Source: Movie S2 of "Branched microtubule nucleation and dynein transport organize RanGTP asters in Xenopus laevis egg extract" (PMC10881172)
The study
The authors add RanGTP to M-phase frog egg extract (no cells) to trigger branched microtubule nucleation, with the motor dynein active or inhibited, and ask how branching and dynein act together in pole organization.

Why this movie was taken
To follow NEDD1, part of the branching nucleation complex, on preassembled structures squashed between passivated coverslips. Top: aster (control). Bottom: feather, the structure formed with dynein inhibited (vanadate in the matching figure). Panels are identified by shape; the caption does not give this layout. Grey: NEDD1, labelled with an Atto488 anti-NEDD1 antibody; microtubules are not shown. Live epifluorescence. Blue dot: aster center or feather vertex. Coloured lines are automatic speckle tracks, already drawn in the first frame: green, inward slow; light blue, fast; magenta, outward. Salmon tracks are not explained. Images were collected every 0.5 s; the printed clock runs 0 to 124 s over 84 frames, about 1.5 s per frame. Scale bars 10 µm, with different magnification in each panel.

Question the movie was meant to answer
Do NEDD1 speckles move on asters and on feathers, and if so in which direction and how fast?

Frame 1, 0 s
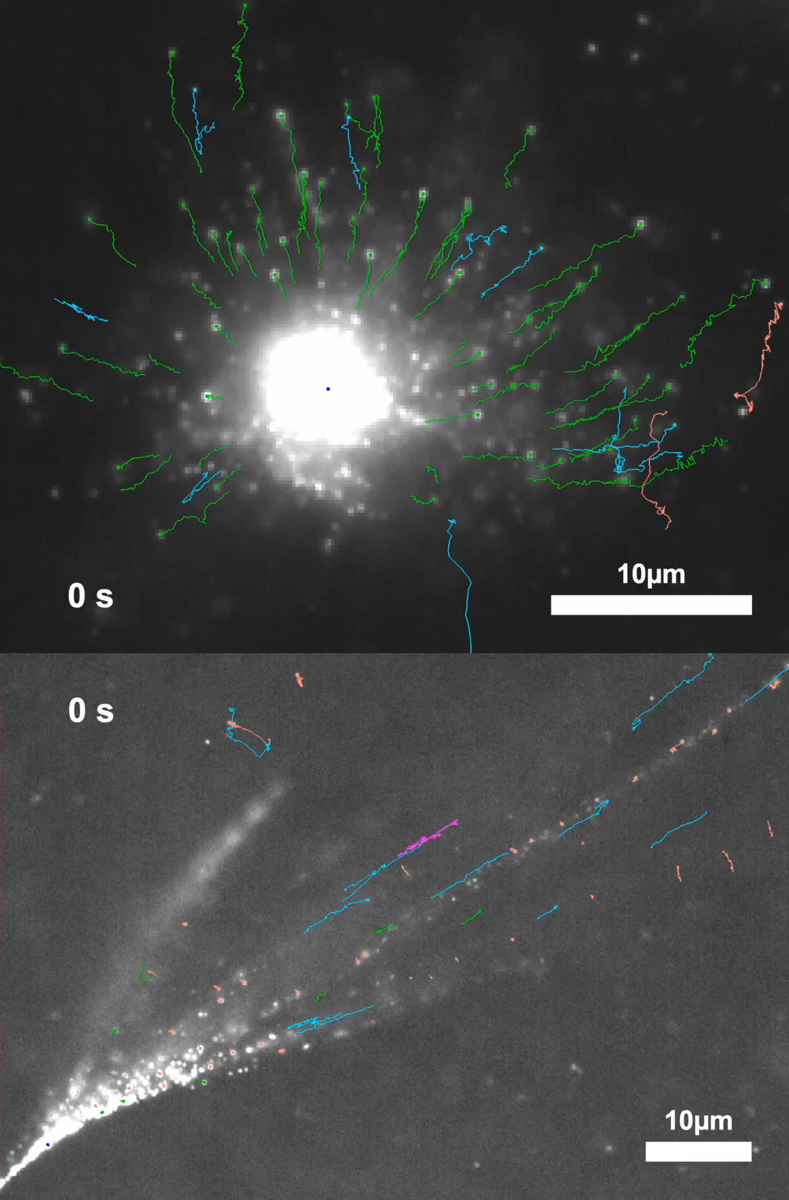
This cell-free M-phase egg extract builds microtubule arrays without centrosomes or chromosomes. RanGTP frees spindle assembly factors such as TPX2, and from other work, augmin then docks γ-tubulin ring complexes onto existing microtubules, with NEDD1 as the adaptor. Each daughter microtubule grows at a shallow angle with its parent's polarity, so a NEDD1 speckle probably marks a γ-tubulin complex at or near a minus end. Dynein walks toward minus ends and can gather them, with their cargo, into a pole. Comparing the aster with the dynein-inhibited feather asks whether NEDD1 stays where it branched or is hauled poleward, and whether dynein is needed.

Both structures are already assembled. The aster has packed NEDD1 into a saturated core roughly 6 µm wide, with discrete speckles thinning out around it, as expected if minus ends cluster centrally. In the feather, NEDD1 is densest near the vertex and continues as separate puncta along splayed bundles for tens of micrometres, so its branching machinery remains spread along the array.

One frame shows no motion, but the pre-drawn tracks forecast it: mostly slow, inward, radial paths several micrometres long in the aster, and mainly short, compact paths plus a few longer fast ones in the feather.

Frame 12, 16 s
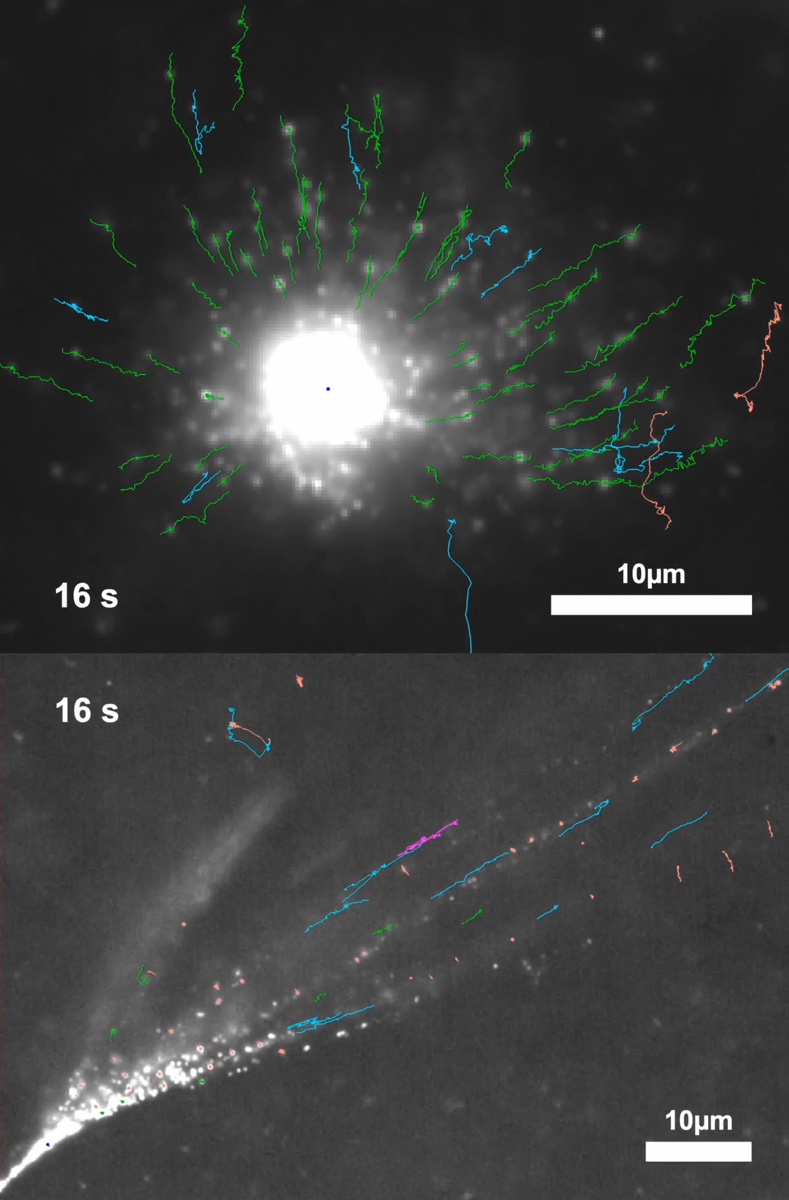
Dynein is probably hauling branching sites toward the aster pole. NEDD1 speckles on several sides of the core converge on it, which rules out simple drift. Most that can be followed advance about 0.3 to 1 µm in 16 s, roughly 1 to 4 µm/min with a median near 2.3, while the slowest barely move. That is more than ten times slower than single dynein-dynactin complexes run on bare microtubules, about 30 µm/min (PMC4158905), so NEDD1 probably rides on microtubules being slid minus end first, or on minus ends dragged against crosslinks. Contraction of the whole network is another possibility, though speed rises only weakly with distance from the pole.

In the feather, puncta along the long bundles and near the vertex hold position to within a fraction of a micrometre. With dynein inhibited, most NEDD1 therefore seems to stay anchored where it docked; the salmon tracks on bundles mostly mark such stationary puncta. A minority does move: one faint speckle about 39 µm from the vertex glides roughly 2 µm toward it, near 7 µm/min, so some poleward movement persists despite the inhibitor. The saturated aster core hides whether arriving NEDD1 accumulates.

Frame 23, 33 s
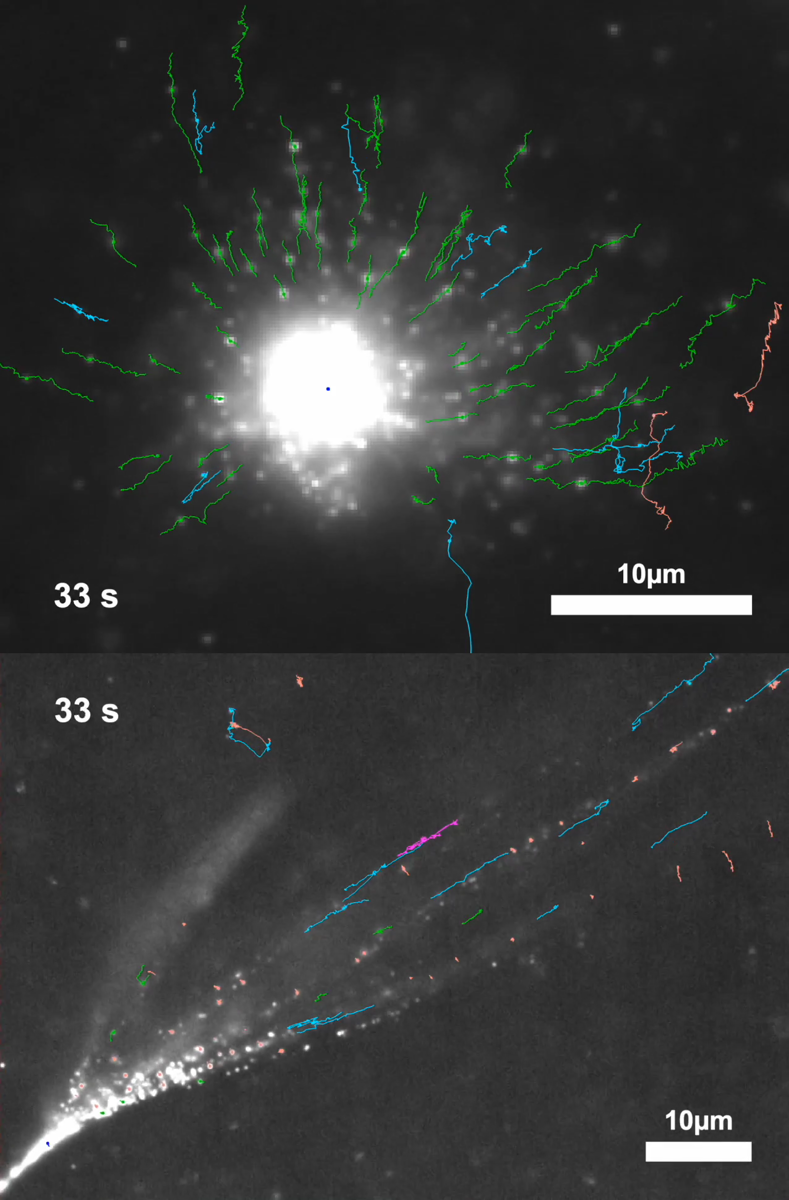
NEDD1 keeps moving toward the aster pole at a little over 2 µm/min on average, but sites differ severalfold, as expected if motors pull branching sites through a crosslinked network. Tracked speckles gain about 0.3 to 1.1 µm in 17 s, roughly 1 to 4 µm/min. Engaged dynein working against crosslinks or kinesin-5, which opposes poleward sliding in other spindle work, could produce this spread.

Speckles within about 8 µm of the center generally move less than those beyond 12 µm (medians about 1.8 and 2.6 µm/min), perhaps because crowded minus ends add drag. The outermost are not the fastest, so uniform contraction alone fits poorly.

In the feather, most bundle and vertex puncta still hold position, which supports a dynein requirement for slow, sustained transport, with the caveat that vanadate, if used here, can affect other ATPases. A few speckles nevertheless run toward the vertex much faster than any followed slow aster speckle: one far out on an arm covers about 2.4 µm between 16 and 27 s (14 µm/min) and then halts, and another on the lower bundle covers nearly 4 µm from 21 to 31 s. Run and pause along the bundle look like motor-driven movement on tracks whose minus ends lie toward the vertex, and not like a sliding bundle, because neighbouring puncta stay put.

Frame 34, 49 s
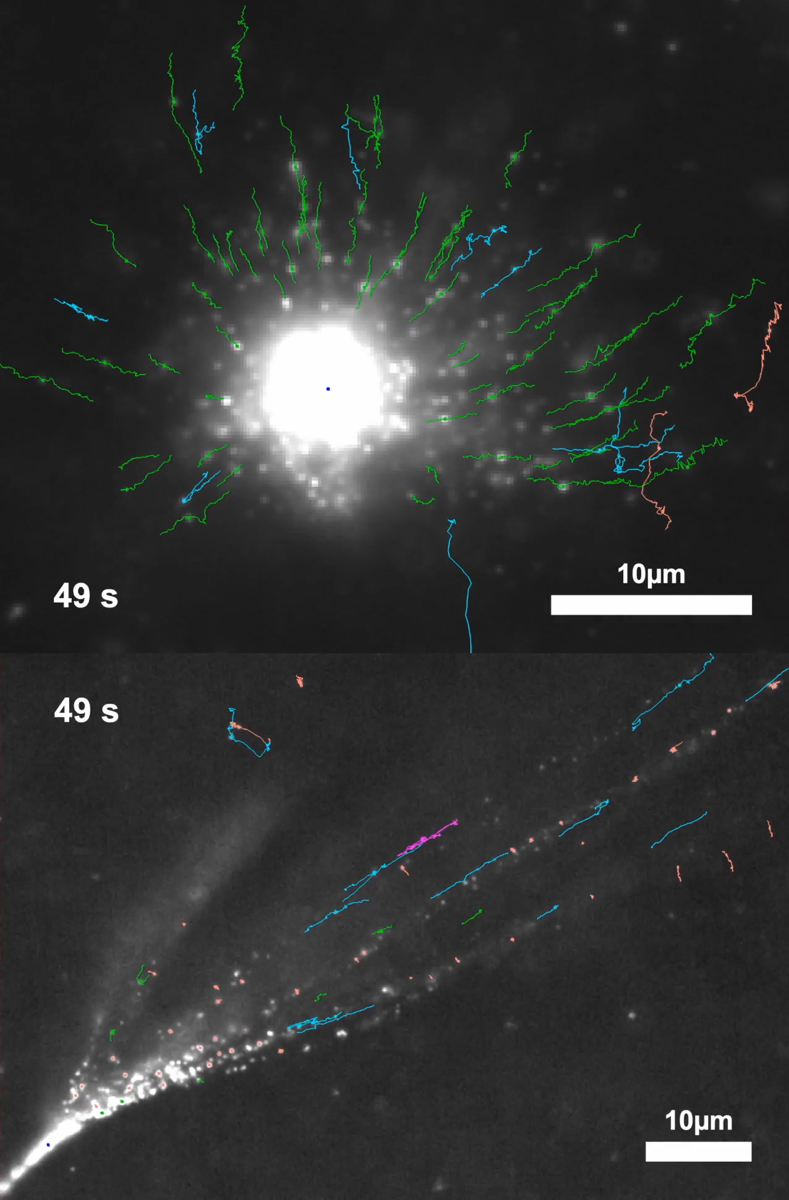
Poleward transport of NEDD1 continues in the aster, and the best-followed speckles advance evenly. One about 12 µm above the core gains roughly 1 µm in 16 s, in small successive steps without a clear stall. Most others gain 0.3 to 1 µm, so the range is about 1 to 4 µm/min. Steady progress at this speed would fit many weakly engaged dyneins sharing the load of a crosslinked network.

Speckles closest to the core are again mostly slow, but one only about 7 µm from the center covers 0.9 to 1 µm, matching others at 13 to 16 µm. Distance alone therefore does not set speed, which weakens my simple crowding-drag idea. Local bundle attachments or motor number probably matter too. One particle behaves quite differently: it leaves the sparse side below the core between about 33 and 40 s, running roughly 5 µm away from the pole at more than 30 µm/min. It is probably loose or carried by a plus-end motor, and is not being gathered.

In the feather, the puncta I can match along the bundles and near the vertex mostly stay in place, so over nearly 50 s their NEDD1 is more likely docked than slowly creeping. The lower-bundle runner continues to about 27 µm from the vertex by 42 s, having covered some 7.5 µm at roughly 20 µm/min, while the arm speckle that halted stays put until about 46 s. Fast runs are therefore intermittent and involve single particles.

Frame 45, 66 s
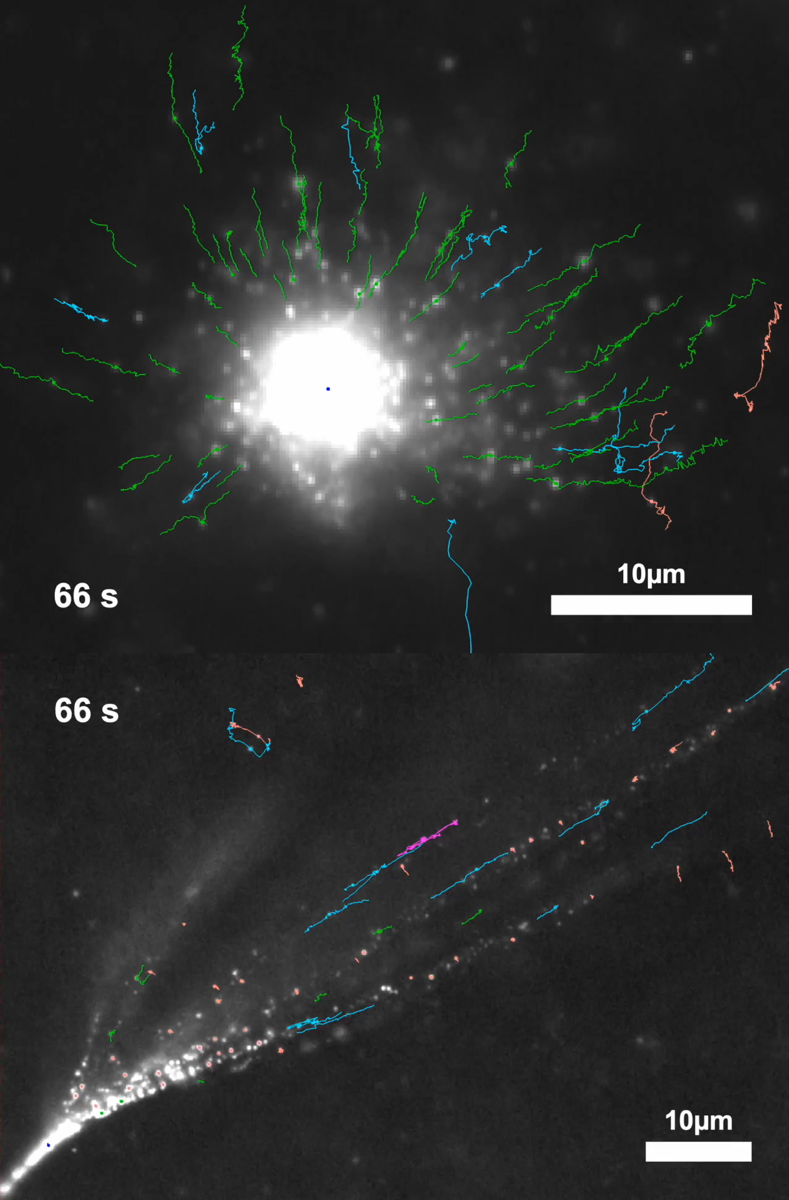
NEDD1 is still being carried poleward in the aster at a similar overall pace, most followed speckles gaining about 0.3 to 1.4 µm in 17 s (roughly 1 to 5 µm/min). The new detail is that close neighbours move independently. One speckle starting about 7 µm from the center hardly moves for the first few seconds, then gains about 1.3 µm and closes on a neighbour nearer the core, which barely advances over the last 9 s. Whole-network contraction alone should not make neighbours move so differently, so they probably ride separate microtubules or bundles, each with its own balance of dynein pull and crosslinker drag. The speckle about 11 µm above the center again advances steadily, by 0.8 µm, so bursts and smooth transport coexist.

In the feather, matched bundle and vertex puncta remain fixed at 66 s, as expected for docked NEDD1 without slow, sustained hauling. The arm speckle that had paused runs again: from about 57 to 66 s it covers some 3.6 µm toward the vertex, close to 24 µm/min. That approaches the speed of single dynein-dynactin complexes, about 30 µm/min in runs of about 5 µm (PMC4158905), and exceeds that of kinesin-14 HSET carrying tubulin, about 9 µm/min (PMC6037785). Residual dynein is therefore a good candidate for the fast minority, but the movie labels no motor.

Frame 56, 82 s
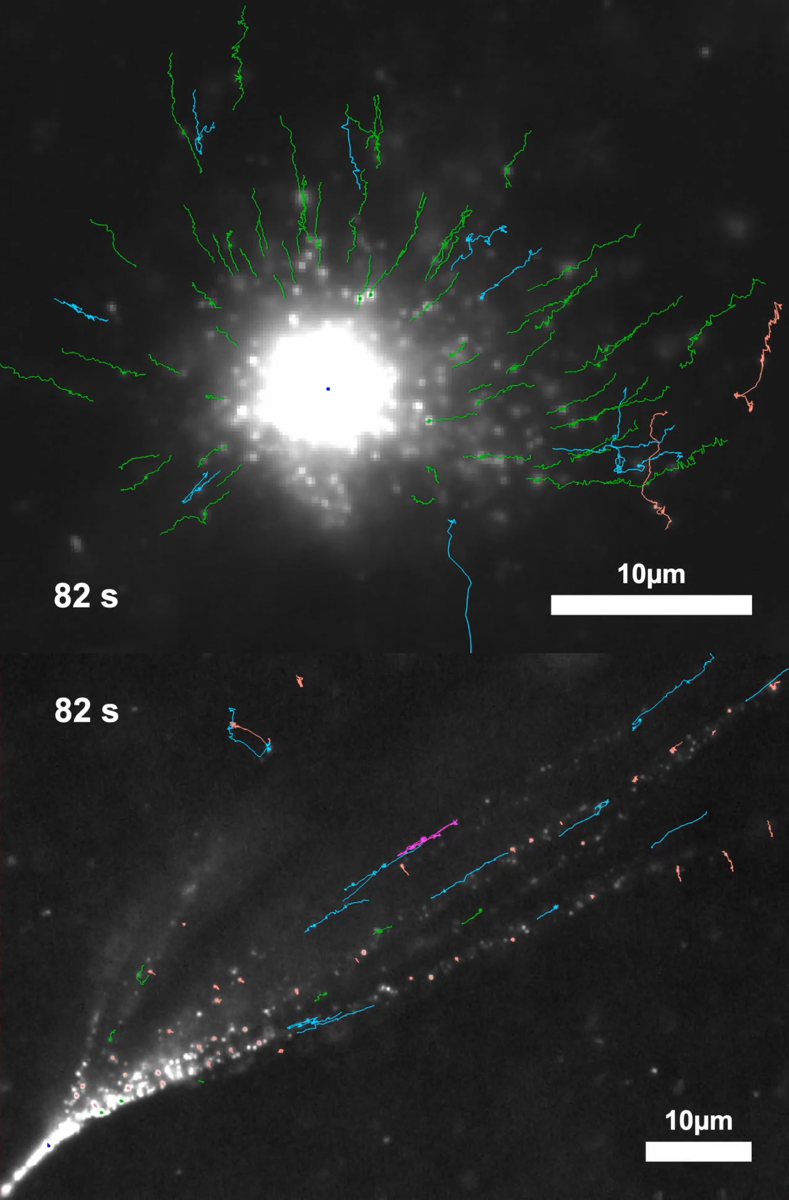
Dynein-dependent forces probably still pull NEDD1 toward the aster pole, with only a weak hint that nearby branching sites share a load. In the pair followed earlier, now about 5 to 6 µm from the center, both speckles nearly pause until about 72 s. The outer one then gains about 0.5 µm by 82 s while the inner one creeps in by only 0.2 µm, narrowing their gap from about 0.9 to 0.6 µm. Restarting at similar times would fit loose crosslinking, but their unequal gains show that each can still slip.

Followed speckles beyond 12 µm move at about 2.5 µm/min, some of them steadily, against about 1.6 µm/min for those within 8 µm. Slowing near the crowded pole, or a contractile component, therefore regains some support, although the pauses do not suit smooth, uniform contraction.

In the feather, matched bundle and vertex puncta remain in place at 82 s, as expected for docked NEDD1 without slow, sustained hauling. The fast minority persists: the arm speckle ends its run at about 70 s and then holds, and a speckle on a middle bundle moves about 2 µm toward the vertex between 73 and 82 s, near 15 µm/min. Each halt suggests that a particle lets go of its motor or meets a docking site.

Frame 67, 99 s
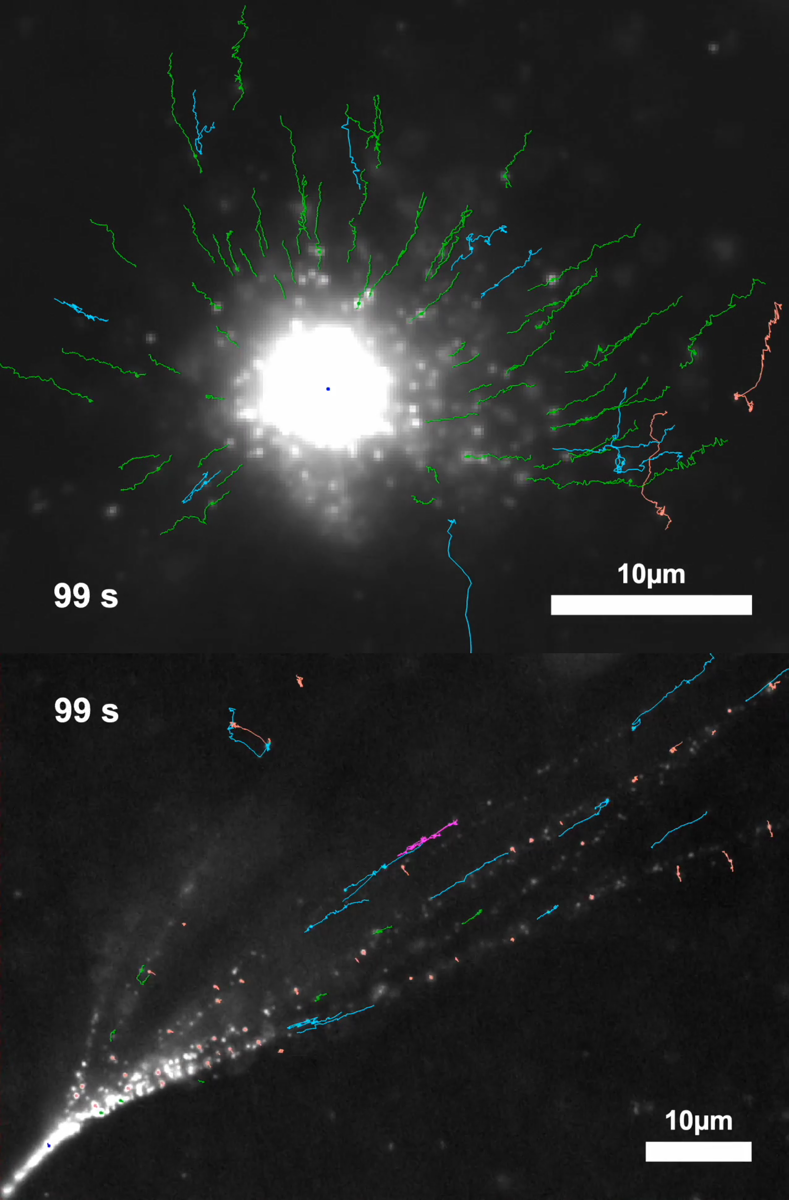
Poleward transport of NEDD1 continues in the aster, and it now looks set by each branching site's own attachments. Two speckles about 13 to 14 µm out behave very differently: one gains about 1 µm in 17 s (roughly 3.5 µm/min) in even steps, while the other gains only about 0.3 µm. Close to the core, one starting just over 5 µm from the center still gains about 0.7 µm. Arrival in the crowded pole therefore does not itself slow NEDD1, which weakens the distance trend I revived at 82 s.

The earlier pair blurs together around 93 to 97 s and reappears about 0.7 µm apart, so loose coupling remains possible but unproven.

In the feather, matched puncta stay put for another 17 s, again consistent with docked NEDD1 lacking slow, sustained hauling. The mobile minority is not purely inward: one faint speckle about 62 µm from the vertex drifts roughly 1 µm outward between 85 and 97 s, near 5 µm/min, with some side-to-side wandering. Loose attachment, diffusion along the bundle or a plus-end motor could each do this.

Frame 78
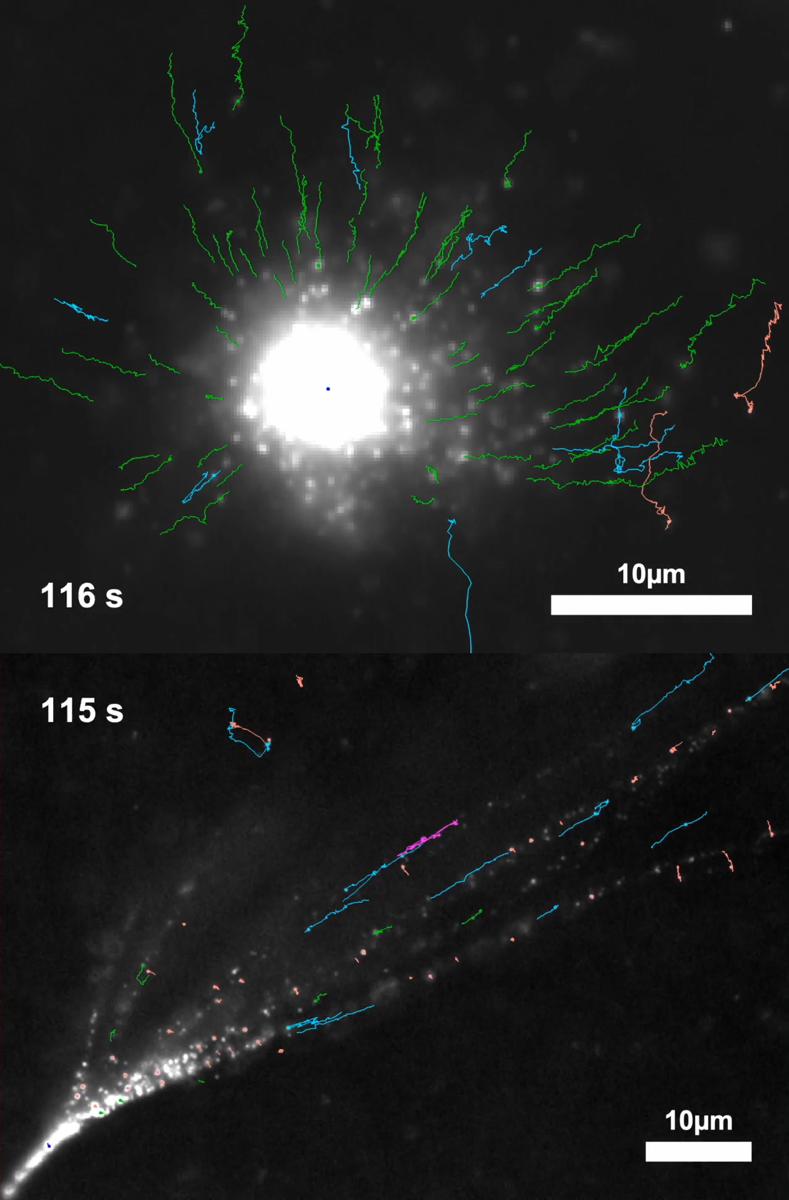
Dynein-dependent pulling probably still carries NEDD1 toward the aster pole, and sites keep their individual paces. The speckle that advanced evenly from 13 to 14 µm out continues without a stall, from about 12.5 to 11.8 µm, roughly 2.5 µm/min. Its slow companion gains only about 0.2 µm again, so whatever holds one site back persists for more than half a minute. Another speckle, about 12 µm out, appears to make half of its 1 µm gain in a burst between about 103 and 106 s, perhaps as motors engage or a crosslink releases. Steady, slow and bursting sites therefore coexist at similar distances.

Nearer the core, speckles starting about 6 to 7 µm out gain 0.4 to 0.7 µm. The earlier pair creeps inward, the outer one slightly faster, and their gap narrows only from about 0.75 to 0.65 µm, so they slip little relative to each other.

In the feather, matched bundle and vertex puncta still hold position at 115 s, consistent with docked NEDD1 lacking slow dynein-driven transport. The fast minority is now obvious: a speckle near the far end of an arm covers about 4 µm toward the vertex between 102 and 115 s, and another on the outer bundles sets off at about 109 s at roughly 25 µm/min.

